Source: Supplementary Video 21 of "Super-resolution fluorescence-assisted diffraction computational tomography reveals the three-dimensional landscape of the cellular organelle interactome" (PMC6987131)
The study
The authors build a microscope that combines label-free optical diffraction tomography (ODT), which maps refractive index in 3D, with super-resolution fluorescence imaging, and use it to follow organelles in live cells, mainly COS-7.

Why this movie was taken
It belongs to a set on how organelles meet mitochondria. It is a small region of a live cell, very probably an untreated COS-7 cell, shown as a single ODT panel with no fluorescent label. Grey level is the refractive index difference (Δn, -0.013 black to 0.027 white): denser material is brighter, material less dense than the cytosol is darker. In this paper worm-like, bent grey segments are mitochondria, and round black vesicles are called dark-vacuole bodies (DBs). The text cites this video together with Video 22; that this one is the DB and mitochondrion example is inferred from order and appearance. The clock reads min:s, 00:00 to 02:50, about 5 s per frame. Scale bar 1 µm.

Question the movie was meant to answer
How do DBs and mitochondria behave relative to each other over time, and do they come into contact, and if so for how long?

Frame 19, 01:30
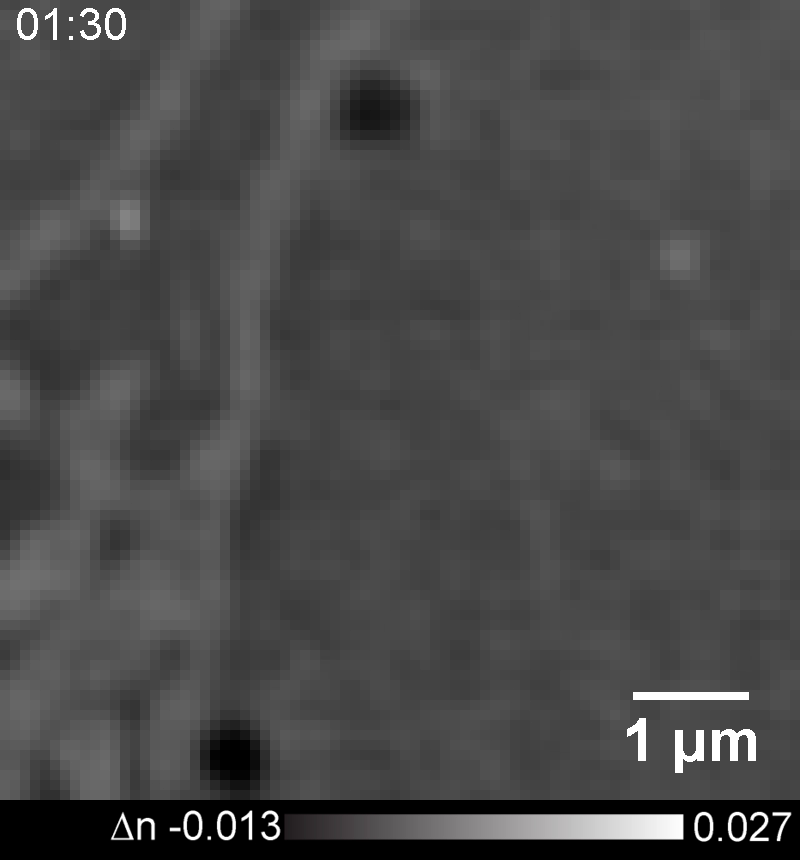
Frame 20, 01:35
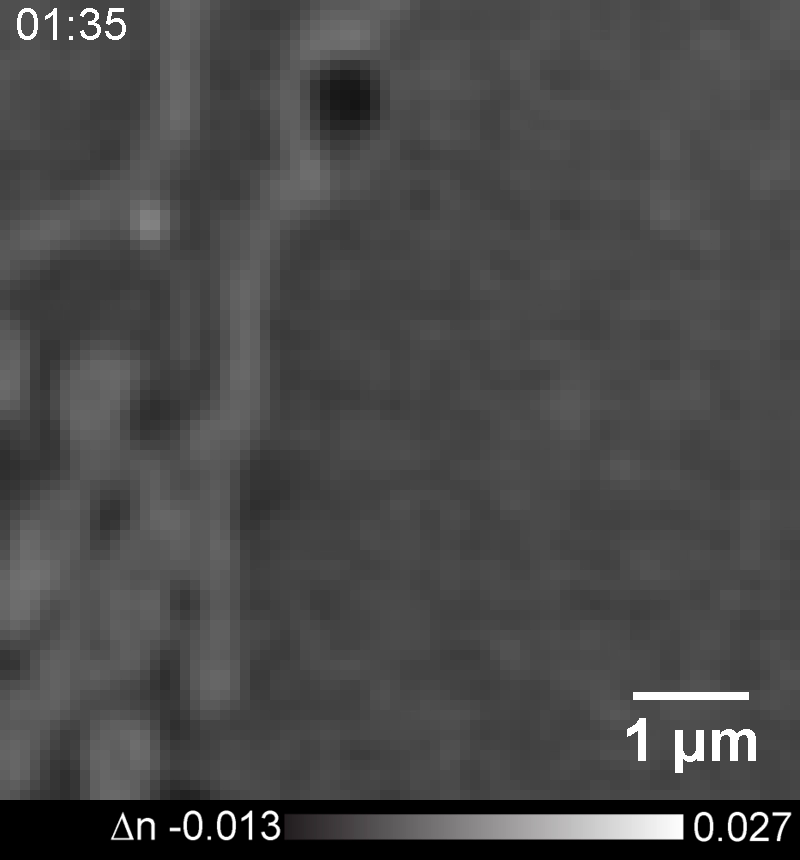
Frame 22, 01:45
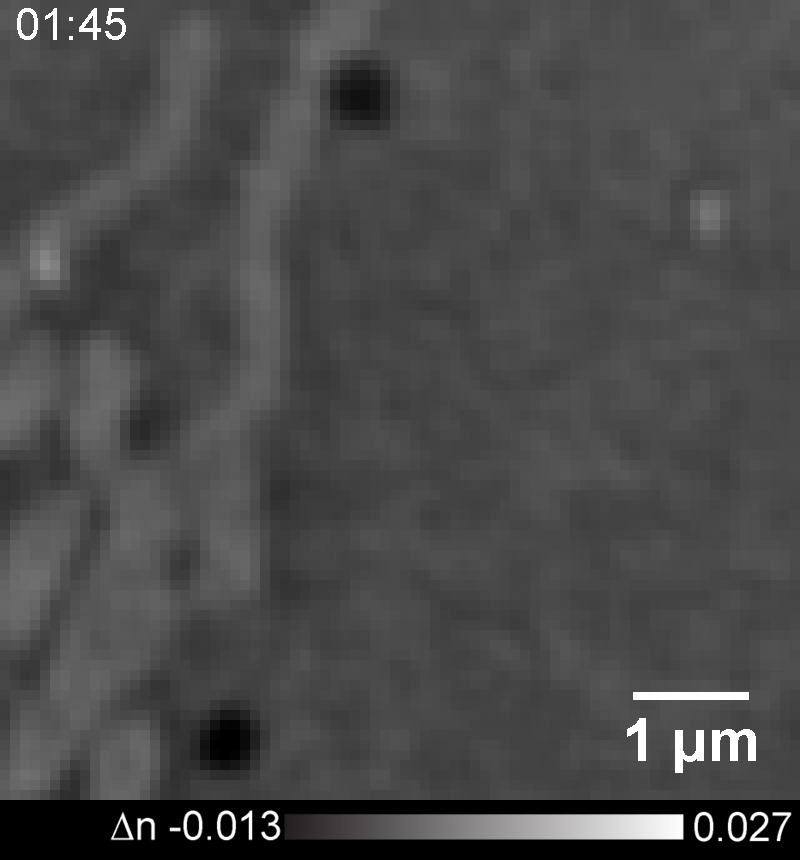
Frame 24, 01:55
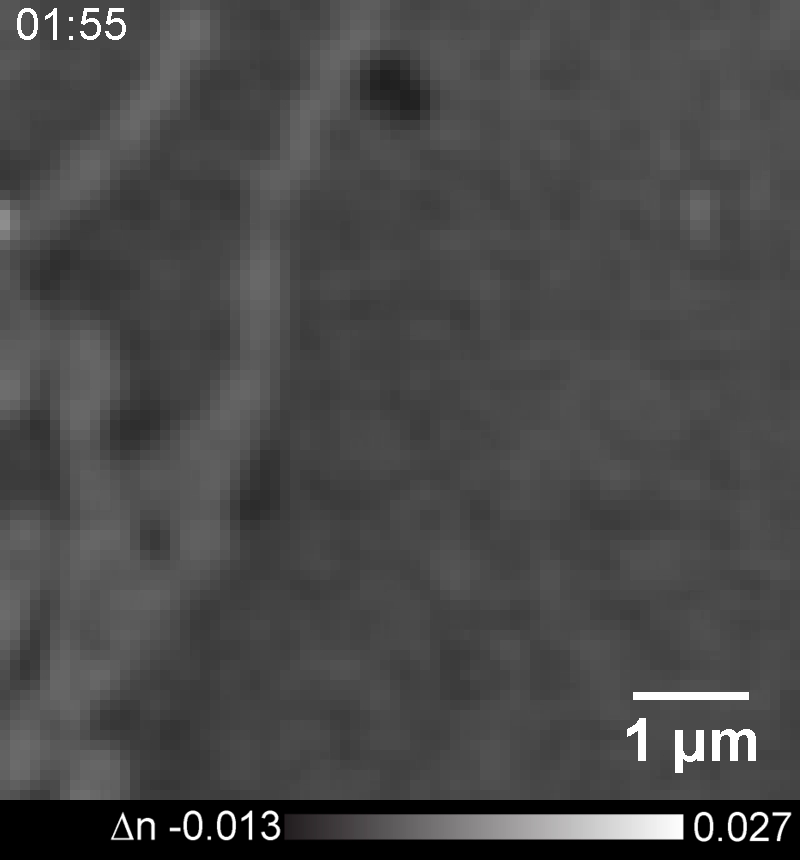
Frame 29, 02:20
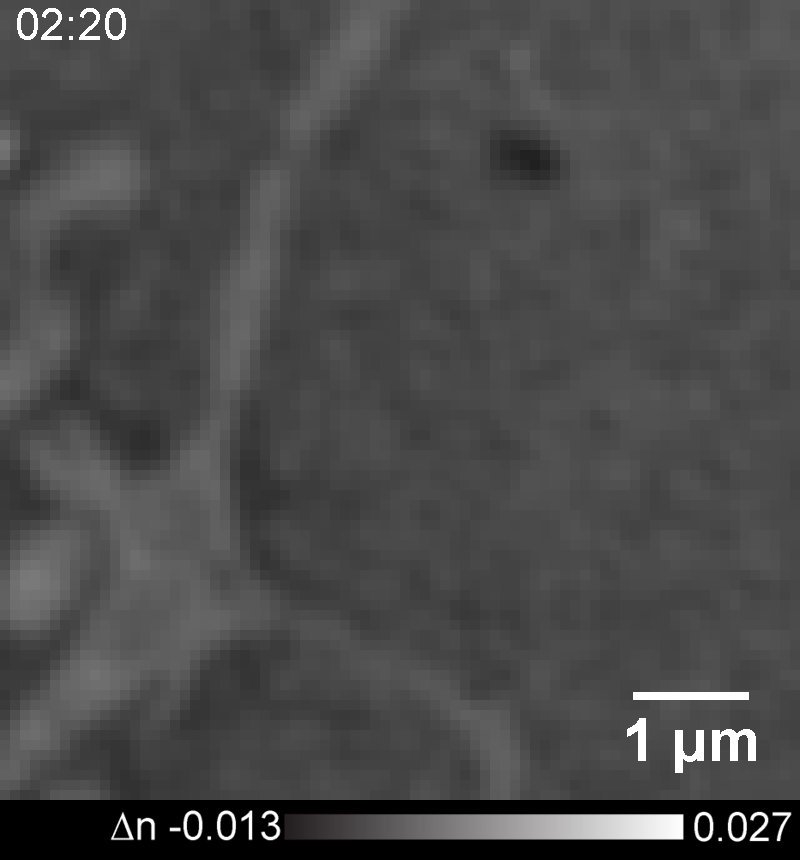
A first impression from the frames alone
DB stalls while the mitochondrion kinks toward it, then both part: a load-bearing link that fails. Seen: the DB moves outward by roughly 0.35-0.4 µm per 5 s between 01:55 and 02:05, while the tubule bends sharply toward it. At 02:10 a bulge faces the DB, and the DB's step drops to about 0.15 µm. By 02:15 the tubule has straightened away and the DB's step is larger again, about 0.25-0.3 µm, before it slows. Inference: slowing under load followed by opposite recoil of both partners is what a stretched tether letting go would give; simple neighbours on one track would not need to recoil apart. The steps are eye estimates near the localisation error, there is one event, and cytoskeletal forces could move both. Known: mitochondria form protein-tethered contacts with endosomes and lysosomes. Few label-free records show such a contact apparently breaking under force.

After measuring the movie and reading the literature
One mitochondrion follows a vesicle, then returns
In one event, the part of a mitochondrion touching a departing low-density vesicle moved outward with it for about 15 s and then returned within 5 s, but the vesicle neither stalled unusually nor recoiled, so a link breaking under force is untested.

What is untested comes first. Force, a tether, and failure under load cannot be measured from one plane at 5 s per frame, and the one available test, a load-dependent stall and release of the vesicle, came out against the reader's idea.

The biology is a round low-density vesicle (DB) that reaches a long mitochondrion at about 00:40, stays against it for about 85-90 s, then leaves. In this one event the mitochondrion's movement is real. From 01:55 to 02:10 its edge facing the vesicle moved 0.81 µm along the vesicle's path; one frame later it was back by 0.66 µm, near its earlier line, and the gap was 1.10 µm. In 15 of 15 frames before 02:05 the centre-to-midline distance stayed at 0.49-0.56 µm. The bulge is brighter than the vesicle's rim, so it is not a halo, and vesicle contrast has no jump at parting, although it fades through the movie.

The 'stall' is ordinary. Four other in-contact slow steps occurred without parting, two of them slower, and another slow step followed separation. The fastest steps of the departure came while the kink grew. The 'recoil apart' is half right: only the mitochondrion reversed, while the vesicle went on forward and slowed.

Dragging of the mitochondrion by a coupled vesicle is still the best account, at about 45%. The full sequence is seen in 0 of 4 other vesicle movies, viewed as sampled frames. One of the four, Video 24, has a mitochondrial tip following a vesicle over 1.6 µm, but the two return together. Several measurements speak against a simple tether. The gap had already doubled by 02:05. The tubule bends by 0.29-0.45 µm away from the vesicle at 00:30-00:40, and bends beside it at 01:35 without parting. A faint strand lies near the vesicle. In the lipid-droplet movie a mitochondrial tip withdraws from a nearly still droplet. Cytoskeletal or ER forces acting on both remain a close rival.

The source paper pictures this event in Fig. 5f, with 02:10 and 02:15 on either side of the parting, and uses such contacts for durations; Fig. 4f shows a vesicle carrying a mitochondrion. Nearest outside work: a mitochondrion stretched between lysosomes and detaching (PMC5670236). What remains new is small: one measured excursion and return, with its cause open.

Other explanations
1. Independent cytoskeletal forces on both, or an ER tubule coupled to both (35%). For: bends of 0.29-0.45 µm more than 1.2 µm from the DB at 00:30-00:40, against 0.32-0.37 at the event (these traces were not redrawn for inspection, though a corner at 00:35 is visible in the frames); a faint spot and strand lies beside the DB at 02:05-02:20. Against: bulge points at the DB in three successive frames.
2. The tubule is the active partner, extending a bulge and withdrawing it (12%). For: bulge is broad and bright; in Video 22 a mitochondrial tip withdraws from a droplet that barely moves. Against: bulge follows the DB's path.
3. Depth or projection effect on contact (6%). For: the DB dims steadily; one plane only. Against: no jump in DB depth at 02:05-02:15 (46, 44, 36 grey levels); tubule displacement is in-plane regardless.
4. Reconstruction halo or motion blur (2%). Against: rim too faint; DB speed at most 78 nm/s here, below the 134-164 nm/s limits in the supplement text supplied with the task.

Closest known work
PMC5670236 (opened in part) is nearest outside the source: SIM of a mitochondrion stretched between two lysosomes for about 10 min and detaching from one, with a thin (~90 nm) intermediate. Same: stretch and detachment from a vesicle. Differs: labelled lysosomes, slower.
PMC6987131 (opened; source): same event in Fig. 5f; DBs carrying mitochondria in Fig. 4f. No kinematics.
PMC10008531 (opened in part): cytoskeletal networks bend and move mitochondria; supports rival 1.
PMC9437119, PMC7985376 (openings only): untethering by Rab7 GTP hydrolysis, an enzymatic alternative to mechanical failure.
PMC11318672 (opening only): mitochondria hitchhike on ER tubules.
Left as new: the measured outward excursion and return for one DB-mitochondrion parting.

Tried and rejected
First automatic trace jumped to a neighbouring mitochondrion (frames 4, 18) and the first DB track confused the two DBs early on; replaced by a constrained trace and hand-seeded DB fits, with key numbers from direct profiles. Speed-falls-with-kink test: not met; speed rose, then fell, and similar dips occur without parting. Distance to the previous frame's tubule scatters more than to the same frame's (SD 0.175 vs 0.100 µm), but the parting frames are included, so it is not used. In Video 24 the DB is faint and moves sideways as well as back at 08:05, so 'joint return' is approximate. The lower DB's contact was not measured.

